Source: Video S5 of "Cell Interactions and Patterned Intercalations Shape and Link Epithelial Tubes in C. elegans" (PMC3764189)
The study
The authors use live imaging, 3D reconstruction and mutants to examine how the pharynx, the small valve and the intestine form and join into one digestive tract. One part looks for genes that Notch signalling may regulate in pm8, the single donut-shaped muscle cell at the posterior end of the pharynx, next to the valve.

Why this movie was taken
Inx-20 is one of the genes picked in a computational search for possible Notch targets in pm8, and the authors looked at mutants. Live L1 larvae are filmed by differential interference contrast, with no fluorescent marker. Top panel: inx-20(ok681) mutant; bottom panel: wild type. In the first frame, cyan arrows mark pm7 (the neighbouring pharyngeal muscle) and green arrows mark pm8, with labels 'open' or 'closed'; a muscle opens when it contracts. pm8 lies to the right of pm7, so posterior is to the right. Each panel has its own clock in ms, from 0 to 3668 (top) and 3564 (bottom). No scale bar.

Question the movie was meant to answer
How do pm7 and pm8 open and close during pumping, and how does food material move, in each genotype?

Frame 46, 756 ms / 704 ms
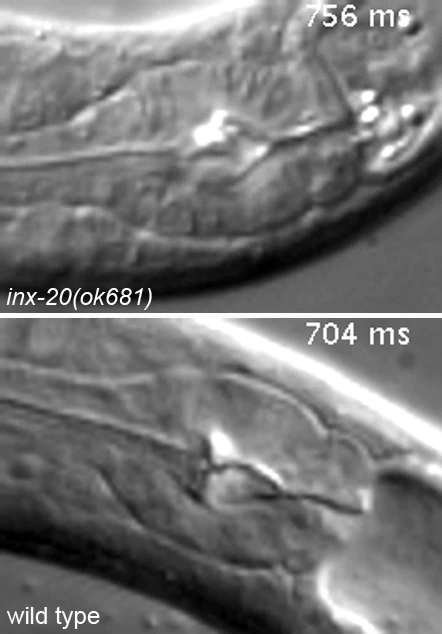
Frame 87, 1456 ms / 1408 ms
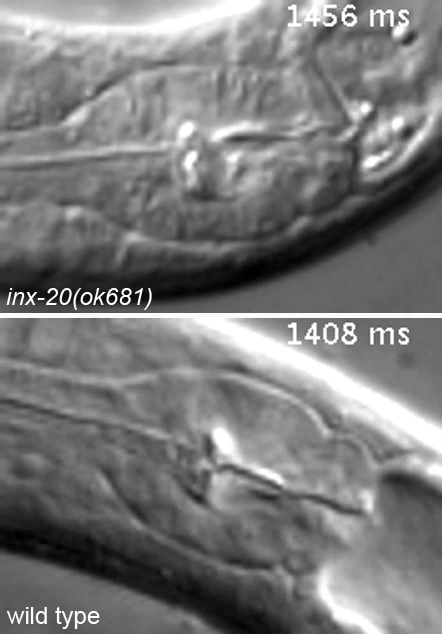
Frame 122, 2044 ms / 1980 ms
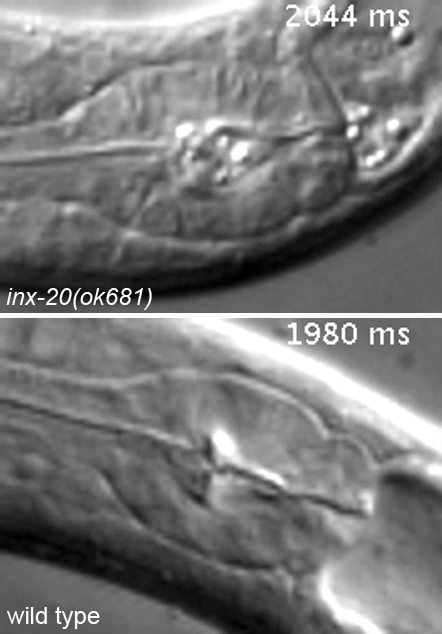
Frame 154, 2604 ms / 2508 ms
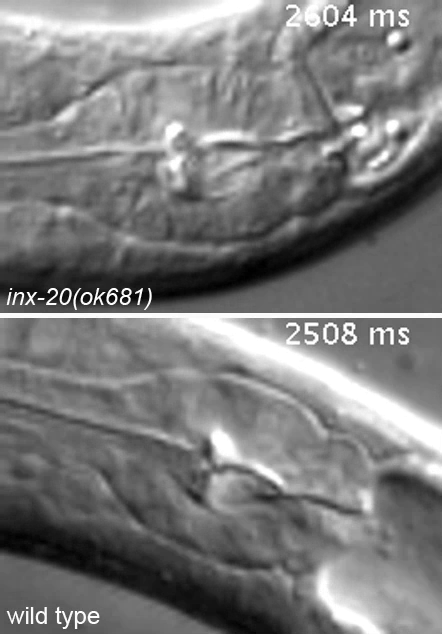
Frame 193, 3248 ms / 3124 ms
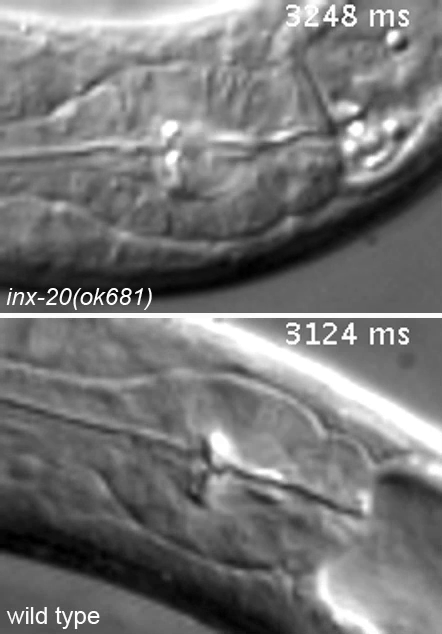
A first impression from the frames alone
Gut granules reflux into the grinder chamber through a channel open from gut to pm7. Frames: at 1512-1596 ms the pm7 and pm8 lumens gape together with large refractile bodies inside. At 1988 ms granules in pm8 blur, and by 2044 ms they lie in pm7 and around the grinder while pm8 narrows. Wild type never shows both lumens widely open with material inside. Inference: enlarging pm7 draws gut contents forward, so pm8 closure works as a check valve on each stroke. This reverses the organ's direction of transport, a possible cause of poor feeding.

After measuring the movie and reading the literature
Mutant worm regurgitates gut contents into its throat
On two of eight throat strokes filmed in one young mutant worm, particles from behind the last throat muscle moved forward into the throat, which the source paper already describes and pictures.

The worm's throat is a muscular pump. Muscle pm7 surrounds the chamber behind the grinder, and ring-shaped pm8 guards the way to the valve and gut. The question was whether, in the inx-20 larva, gut particles run backwards into the grinder chamber.

Some tests the mechanism needs cannot be run here: there are no tagged particles, no other focal planes, no pressure measurement and only one animal per genotype. What follows is what this one plane shows.

On two of eight mutant strokes, material from behind pm7 ends up in it. In the first, pm8 gapes at frames 84-86 while pm7 is narrow; then large bodies sit in pm7 with an open channel behind them. The second is clearer. Particles rest in an open pm8 and valve through frames 99-116. Between frames 117 and 118 the leading edges of both groups jump forward by about 20 pixels, from x=249 to 230 and from 313 to 290, and pm8 then empties as bodies appear in pm7. No bodies were visible in the isthmus just before. Three strokes show no crossing, and three are ambiguous. Repeated frames only freeze motion.

Several results cut against the wider first reading. Wild-type pm7 and pm8 also stand open together, most widely at frames 80-83, without visible particles. Bodies can appear in mutant pm7 with pm8 shut, at frames 63-70, so presence alone does not prove reflux. In none of 15 wild-type strokes did pm8 open first, though 44 ms steps could hide a brief lead. Order of opening therefore fits better than an open channel as such. Suction by pm7 is inferred; gut pressure is not excluded, and the wild-type gut may hold few visible particles. Poor feeding was not measured.

The source paper already reports this. Its text says pm8 could open before pm7, apparently causing regurgitation from the valve or intestine, and the movie legend agrees. Figure 9J shows the first event, and 9I labels a wild-type open/open stage. Figure S4 concerns reporter control only. A later preprint on inx-20 speculates about gut motility, and mouth-end spitting follows a similar valve principle.

One small extra remains: a body moves forward in the isthmus after the second event and returns. A similar feature follows a stroke without reflux, so it is weak. The observation is real in two of eight strokes, the mechanism partly supported, and the finding already published by the authors.

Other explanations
1. Bodies enter from the isthmus or grinder (ordinary food). For: bodies appear in pm7 at frames 63-70 with pm8 shut. Against: isthmus empty before both events; bodies already in pm8 move forward. About 8% as full explanation; it may supply some bodies, especially in event 1.
2. Bodies come sideways into focus. For: single plane. Against: streaks lie along the lumen axis. About 5%.
3. Gut pressure, rather than pm7 suction, pushes material forward. For: mutant gut is packed with particles. Against: movement coincides with pm7 opening. About 20-30% as a main or added force; not separable here.
4. The wild type differs in visible gut particles, not only timing. Cannot be excluded; it does not explain early pm8 opening.
5. Repeat-frame or display artefact. Against: repeats only freeze motion. Under 1%.

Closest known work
Nearest: PMC3764189 (opened), the source paper: same event, same movie, same explanation in outline. Left over: stroke counts, and the point that wild-type lumens also overlap open without visible reflux (9I already labels such a stage).
PMC13252183 (opened at passages, 2026 preprint): inx-20(ok681) extends reproductive span; INX-20 at the pharyngeal-intestinal junction; speculates about gut motility and nutrient flux; no reflux measured in the passages read.
PMC8331187 (opened at passages): spitting when the anterior pharyngeal valve stays open; similar valve-timing principle, but at the mouth end and light-induced.
PMC4267947 (opened at passages): eat-5 innexin loss removes terminal bulb excitation from adjacent muscle; searches for regurgitation, pm8 and valve gave no relevant passage.

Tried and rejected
Grinder pixel counts: rejected, the grinder brightens as it rotates on every stroke. Gut pixel loss: support only, because the bulb shifts. Automatic isthmus tracker: jumped between the lumen line and the body before frame 130, so positions there are by eye. 'Wild type never opens both lumens': rejected. Reflux on every mutant stroke: rejected, 2 of 8 clear, 3 none, 3 ambiguous. Isthmus transport as a result of reflux: weakened by the frame 49-55 control.

